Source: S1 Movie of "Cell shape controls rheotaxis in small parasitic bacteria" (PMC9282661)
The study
The authors film small parasitic bacteria of the genus Mycoplasma, which lack a cell wall and glide over surfaces, in a flow chamber connected to a syringe pump, and test how controlled fluid flow affects their movement.

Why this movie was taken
It is part of the basic description of Mycoplasma pneumoniae strain M129, used as wild type, on a glass surface without and then with flow. Phase-contrast microscopy, one panel, no fluorescent marker; the buffer is phosphate-buffered saline with 10% horse serum, and M. pneumoniae experiments were done at 30°C unless stated otherwise. Flow at 1.0 mm/s is applied from the right side of the image from 30 s; a blue "Flow ON" label is printed in the last frame. The printed clock runs from 00:00 to 01:28, read as min:s, over 89 frames (about 1 s apart). The stated area is 120 × 90 µm, but the frame's proportions differ (3:2), so the exact scale is unsure; no scale bar is visible in the frames supplied.

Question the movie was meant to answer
Does fluid flow change how the cells move or are oriented on the glass, and if so, how and how soon?

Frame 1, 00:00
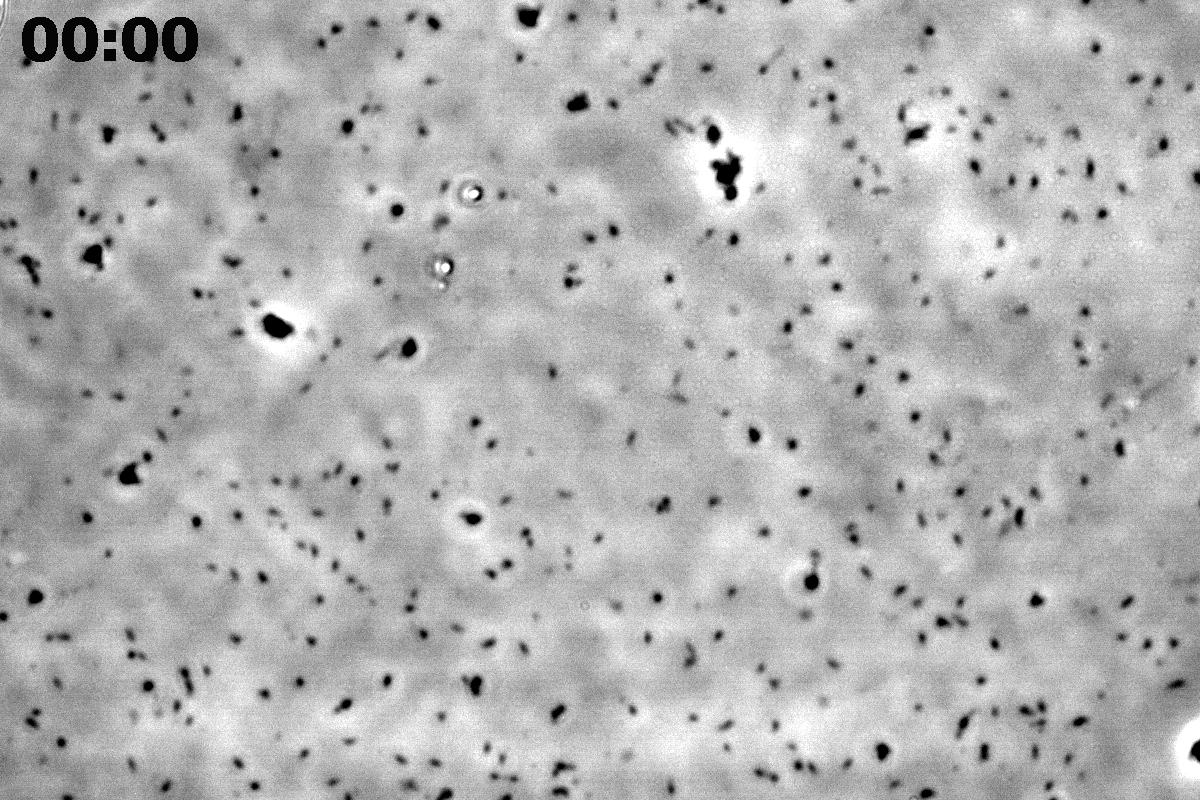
Hundreds of *Mycoplasma pneumoniae* cells sit scattered over the glass before any flow is imposed. Each is a tiny, wall-less bacterium whose shape depends on its membrane and internal cytoskeleton. From other work, one pole forms an attachment organelle, where P1 adhesin complexes grip sialylated sugars; here the serum probably supplies these as a glycoprotein coat on the glass. Repeated binding and release pulls the cell forward with this pole leading, usually at a fraction of a micrometre per second. ATP probably powers this, though direct proof comes from a relative, *M. mobile*, and not from this species (PMC4923136). In the human airway, the same machinery holds and moves the parasite on epithelium swept by mucus and fluid.

The experiment asks what drag does to this front-anchored glider. Flow could detach cells, push them downstream, swing their bodies around the gripping pole and so redirect gliding, or have little effect.

Most cells appear as separate small dots or short rods, and the discernible long axes point in varied directions, with no obvious shared alignment. The larger dark bodies with bright halos are probably clumps of cells, thick enough to shift phase strongly. The organelle is not resolved, so front and rear cannot be assigned, and one frame cannot show which cells are gliding; the next 30 s without imposed flow provide that baseline.

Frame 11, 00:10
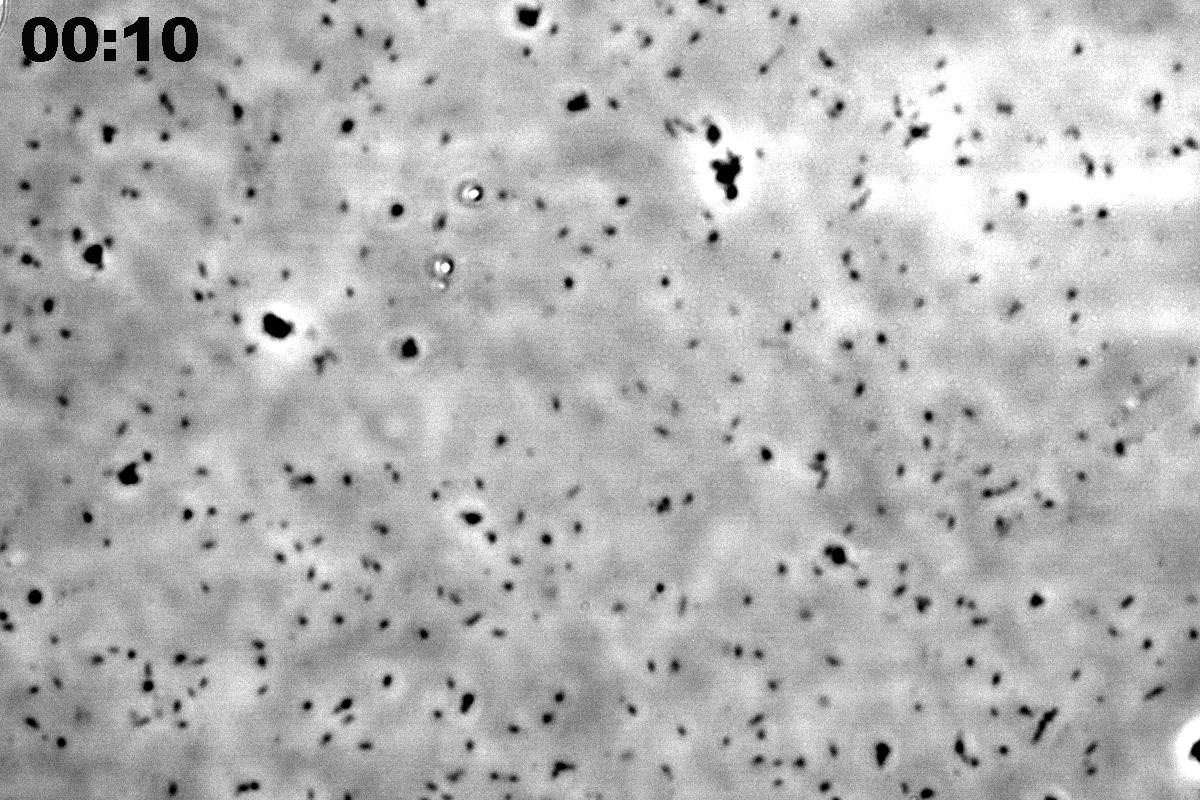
Many *M. pneumoniae* cells are gliding under their own power before flow is imposed, and the population has no common heading. One dark, haloed body, probably a few attached cells or a small clump, advances in steady small steps toward the upper right, while a single cell in the right half travels steadily toward the upper left and another moves down and to the right. These different headings beside fixed large clumps and stationary cells rule out stage drift or carriage by a current. If the stated width holds, the faster ones cover roughly 3-4 µm in 10 s, 0.3-0.4 µm/s, close to the 0.33 µm/s measured for this species elsewhere (PMC8498583).

Each mover's heading is probably set by where its attachment organelle points, with nothing obvious to align it. The cells that stay put may be bound but not cycling their adhesins, or pausing. The bright horizontal streaks are probably out-of-focus material in the buffer above, and they run leftward by tens of micrometres per second. The buffer is therefore probably not perfectly still, but this drift is too weak to carry or steer the attached cells.

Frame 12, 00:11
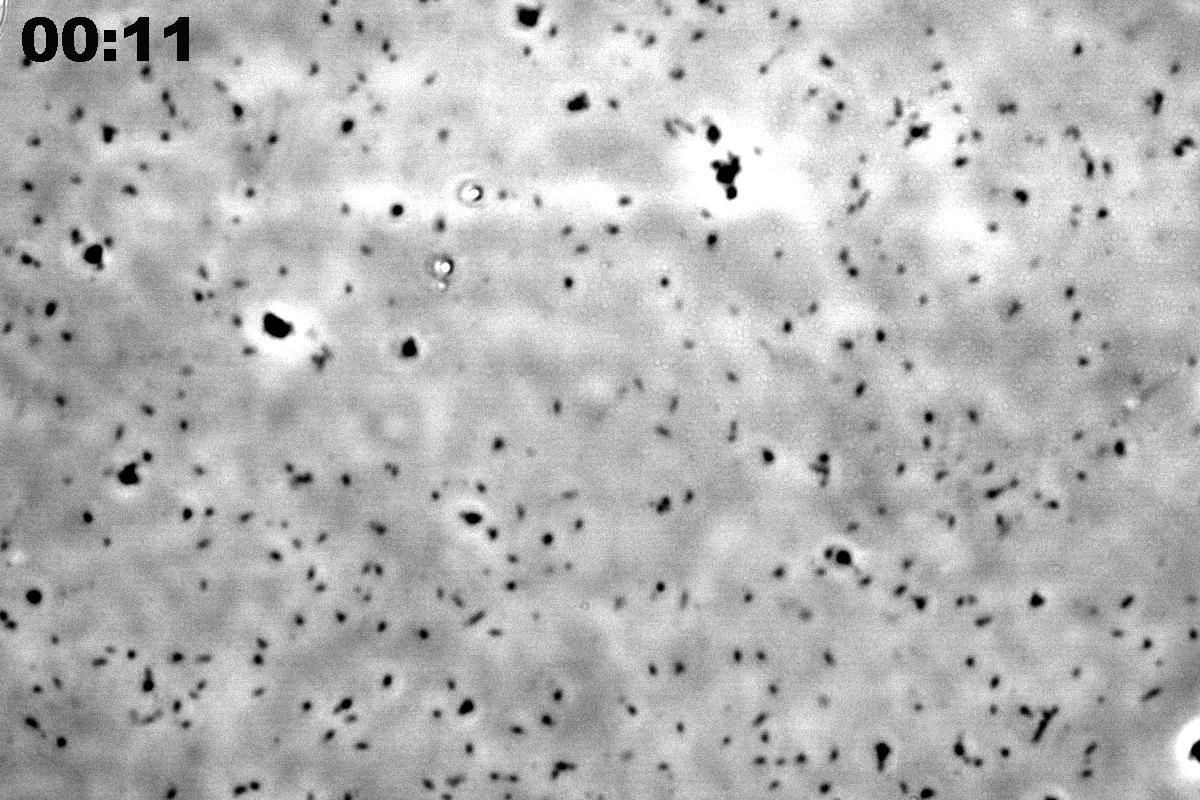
Individual *M. pneumoniae* cells keep gliding independently before flow is imposed, taking different headings even when close together. In the lower right, one cell shifts down and to the right, away from a neighbour that stays put, while nearby cells step to the right and up and to the right. At the right edge, two cells draw together until they almost touch. A current would not move one cell past a fixed neighbour or bring a pair together, so each cell is probably pulled by its own attachment organelle.

These steps are about 0.3-0.5 µm in one second, if the stated width holds, matching the earlier 10 s estimate. A small haloed clump below the centre moves about 0.6 µm, to the right and slightly down, only a little farther than the single cells.

The bright streak runs about 50 µm leftward in the same second without displacing the cells beneath it. Suspended material above is probably drifting slowly, and adhesin grip holds the attached cells against it.

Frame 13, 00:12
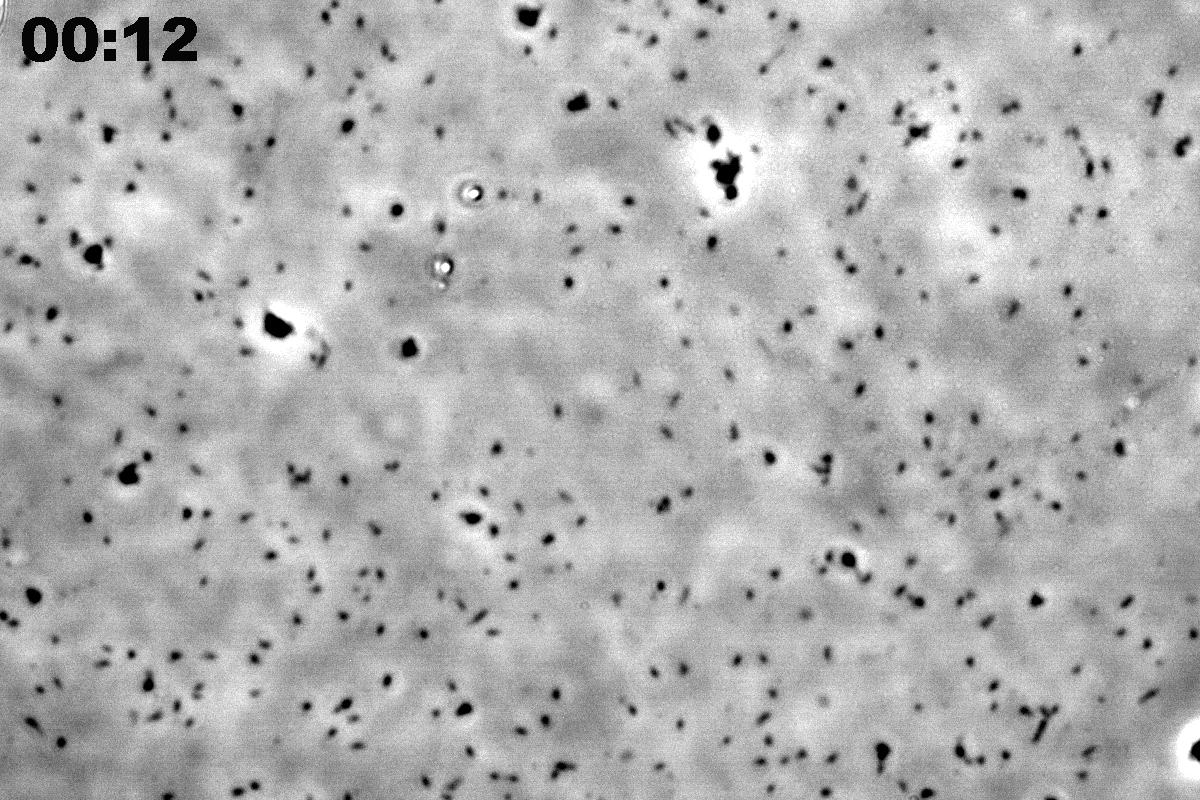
Gliding continues before the imposed flow, and each *M. pneumoniae* cell still sets its own heading. Between the large upper clump and the bright-ringed bodies, two close neighbours shift in opposite directions, one right and slightly up, the other left, each by roughly 0.4-0.5 µm if the stated width holds. Two cells just below them stay put, and farther down some cells edge upward while another moves down. No current could produce this mixture, so the pull is probably generated within each cell.

The small haloed clump below the centre takes a second step to the right and slightly down, again about 0.6 µm, widening its gap from the cell behind it. Two matching steps make it a steady glider at the upper end of the single-cell pace, and its kept heading suggests that its attachment organelles pull roughly together or that one dominates. Its bulk apparently costs it little, plausibly because viscous drag in nearly still buffer is small beside the adhesin-generated force; flow will raise that load.

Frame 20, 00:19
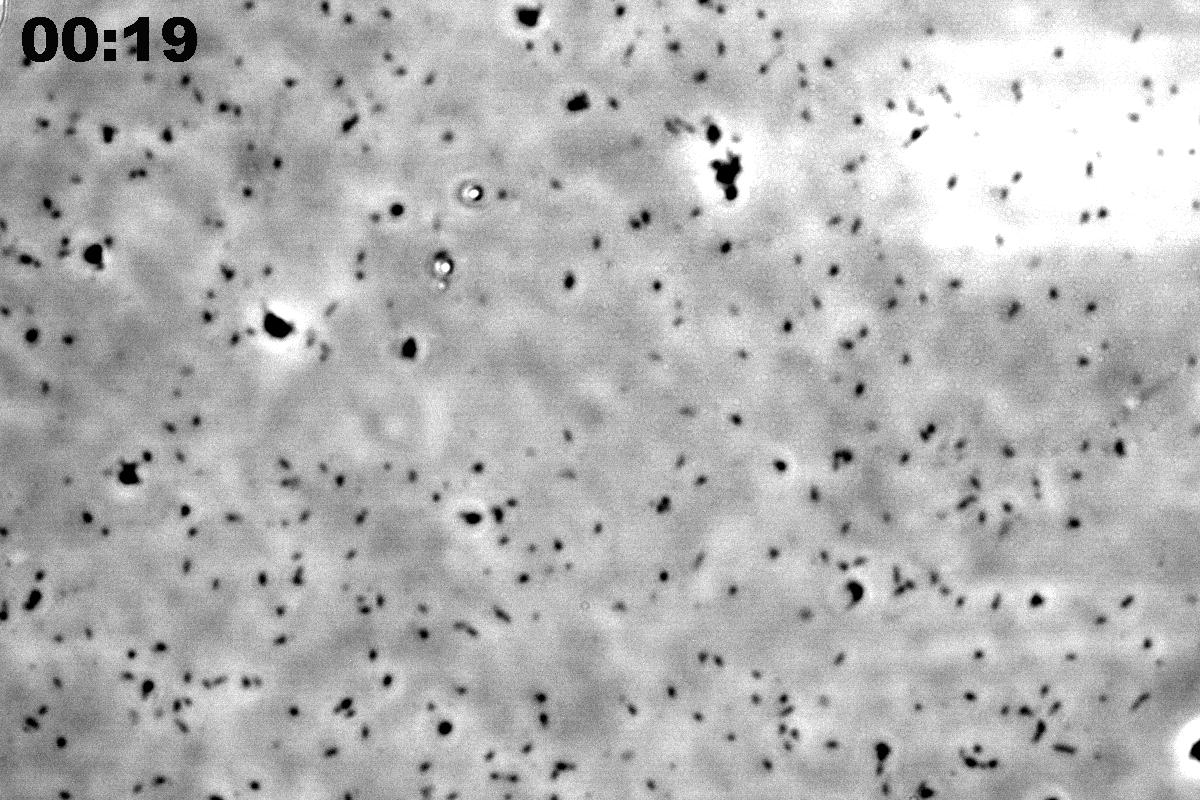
Without imposed flow, the *M. pneumoniae* cells steer themselves, and close neighbours can now be seen parting. At the right, one compact dark body lengthens, then resolves over about 7 s into two cells about 2 µm apart. They had probably been lying in contact, and their attachment organelles then pulled along different lines. Late separation of division daughters could look the same, but without earlier history this cannot be judged.

The small haloed clump with a cell behind it bends from rightward to nearly straight down while holding about 0.5 µm/s, if the stated width holds. Its straight course was brief, although its pace has barely changed. Its organelle or organelles probably re-aimed, perhaps as uneven binding swung the leading end. Such spontaneous turning is the baseline for judging any flow-induced reorientation.

The large clumps stay fixed. A bright, out-of-focus body, probably suspended in the buffer, comes in overhead from the right. Beneath it, cells look smaller or fainter because of saturation, so this is not evidence of detachment.

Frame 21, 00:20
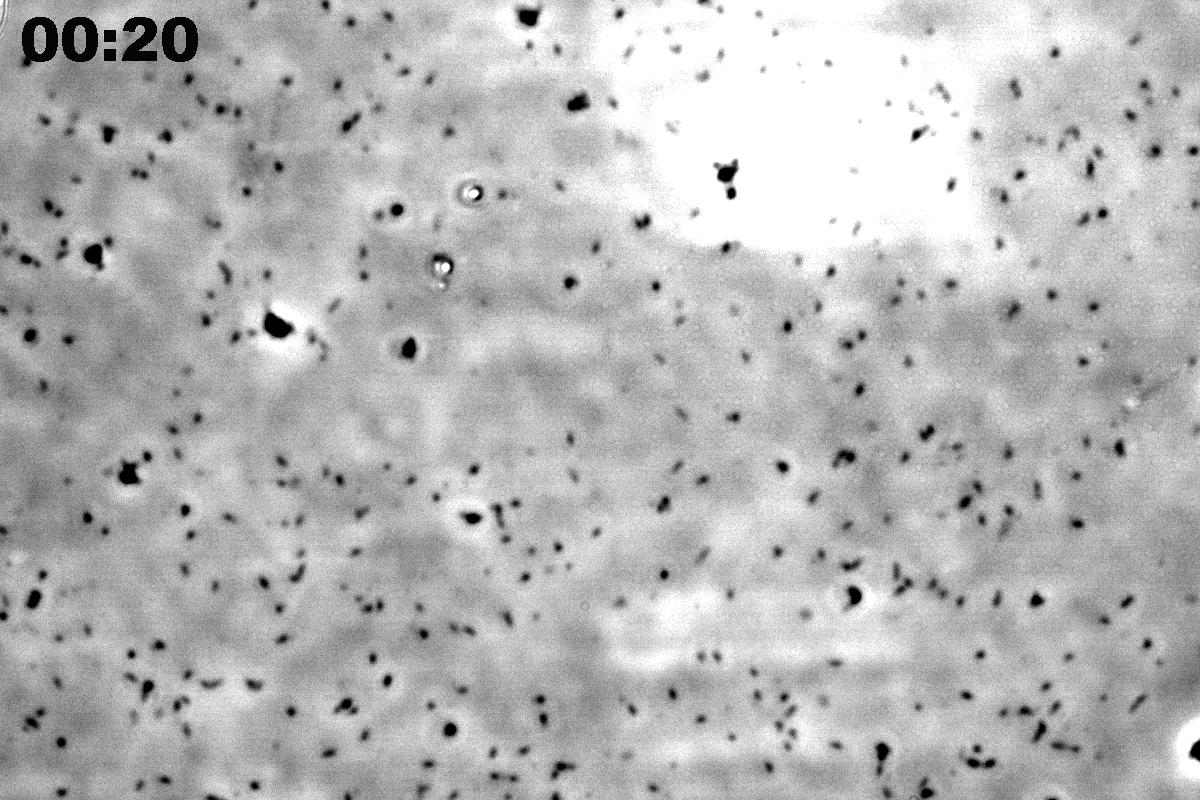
Gliding stays self-steered before the imposed flow, and *M. pneumoniae* cells now meet as readily as they part. Left of the large upper clump, a close pair closes its gap until the two read as one body. Two pairs in the lower left blur into single short rods, probably cells pulled into contact, though one frame cannot exclude lost resolution. Such meetings show that compact bodies can be temporary neighbours, which makes chance contact a little more likely for the pair that separated earlier, without excluding division.

At the right, two neighbours shift apart, one left and one right, by about 0.25 µm each if the stated width holds. A compact dark body near the bottom moves about 0.6 µm rightward. These mixed headings still point to traction generated within each cell, even as the suspended bright body drifts leftward overhead.

That body now covers the large upper clump, so the fading of its upper lobe is probably saturation, not cells detaching.

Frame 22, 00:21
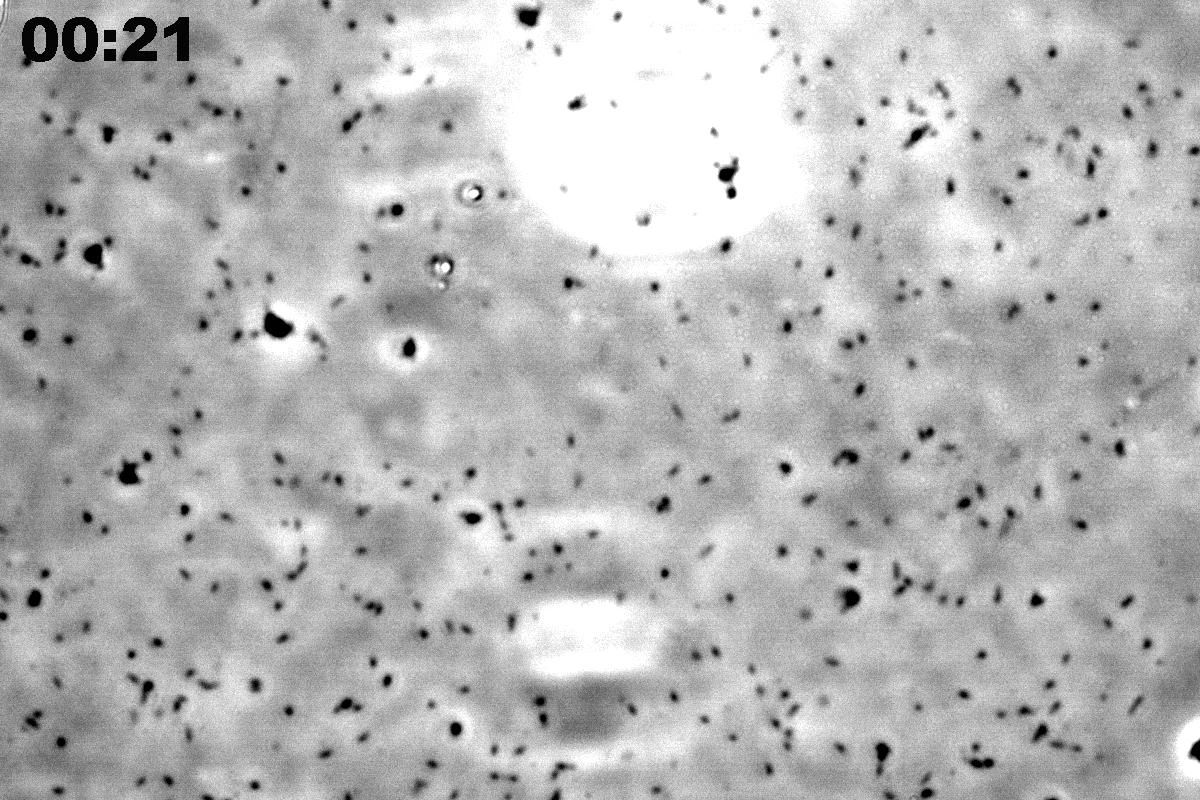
Each *M. pneumoniae* cell still steers itself before the imposed flow. Below the large upper clump, one slender cell steps up and to the left along its own long axis while a close neighbour steps down and to the right, each by about 0.5 µm if the stated width holds. Travel along the long axis fits a pole-mounted organelle pulling the body behind it, though the organelle remains unresolved. Farther right, two members of a trio draw closer together, while several darker bodies nearby stay put.

The compact dark body near the bottom takes another step of about 0.6 µm to the right. Its kept heading suggests that its net adhesin pull stays aimed the same way for at least two seconds.

The suspended bright body has drifted about 15 µm farther left, and cells it had faded reappear dark near their former positions, while the pair left of the clump now pales in place. This strengthens the saturation reading: those cells had not let go of the glass, and the slow drift above does not move them.

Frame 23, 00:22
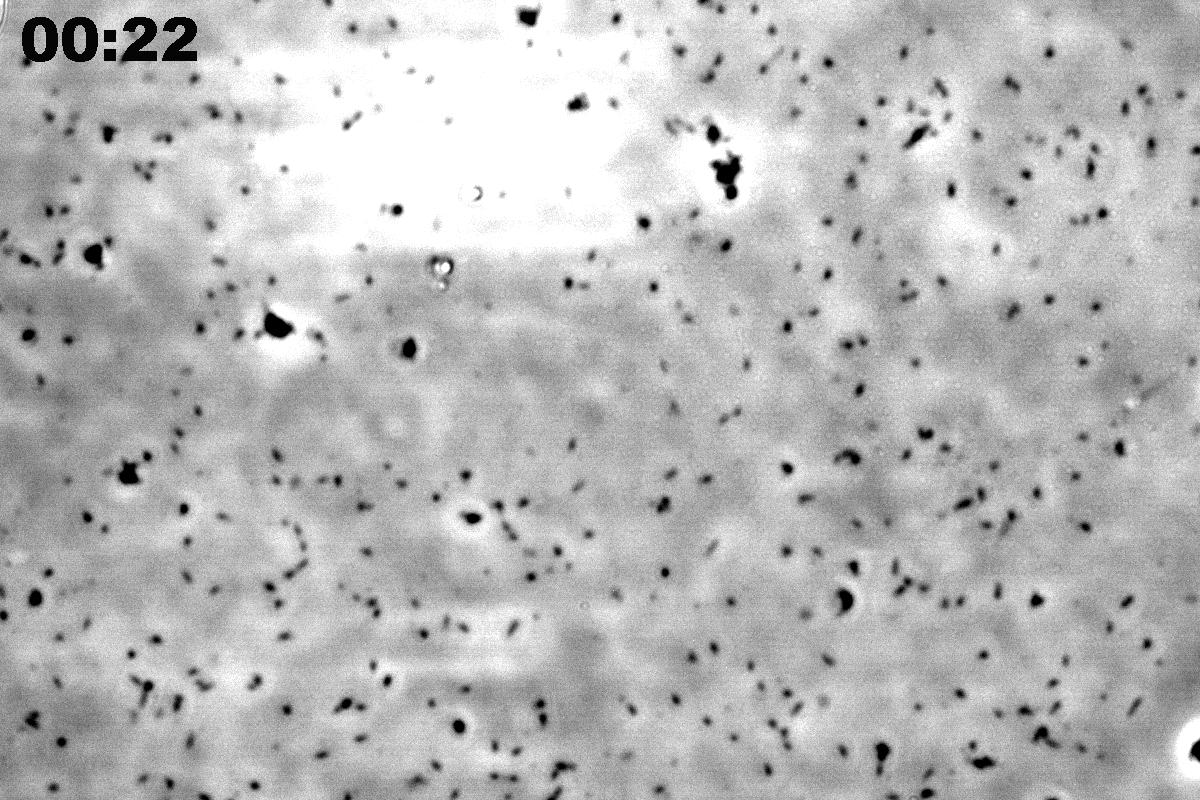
*M. pneumoniae* cells still glide independently before the imposed flow, and neighbours within a few micrometres take different courses. Above and to the left of the large fixed clump in the left half, two close cells part: one steps up and to the left, the other down and to the right, while a third just beside them stays put. To the right of that clump, a slender cell moves up and to the right, roughly along its long axis, by about 0.6 µm if the stated width holds. Like the earlier slender cell, it fits traction from one pole, though the organelle is unresolved. Farther down, two cells draw closer together.

Most other steps are about 0.3-0.5 µm, so the gliding machinery shows no obvious change in speed.

The upper lobe of the large upper clump is dark again now that the bright body overhead has drifted left, supporting the earlier view that its cells had stayed attached.

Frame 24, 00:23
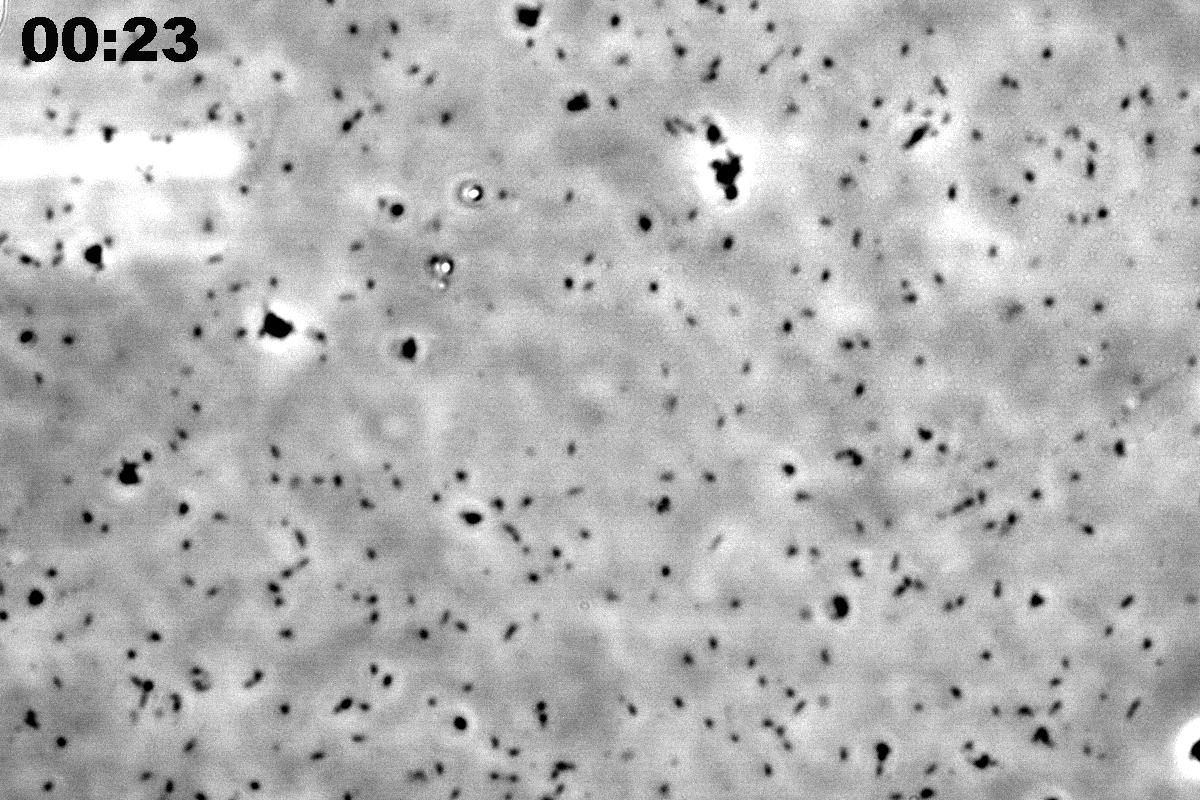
With no imposed flow, *M. pneumoniae* traction and steering are left to each cell. Between the bright-ringed bodies and the large upper clump, the right-hand member of a close pair steps away to the right while its partner stays put, and a third cell just above them edges down and to the left. Below the bright-ringed bodies, a slender cell moves rightward along its own long axis, another case that fits pulling from one pole. Farther down, in a short row, one cell pulls left from its fixed neighbour. These steps are about 0.3-0.5 µm if the stated width holds, so speed looks unchanged. Leftward is where the coming flow will push, but the rightward movers and fixed cells show no such push yet.

In the lower right, the small haloed clump followed earlier, which had turned downward by 00:19, now shifts down and to the left and rounds from a crescent into a compact shape, perhaps because it pivots or its cells rearrange. It is still re-aiming every few seconds.

Cells faded by the bright body overhead again reappear dark close to where they were, so they had stayed attached.

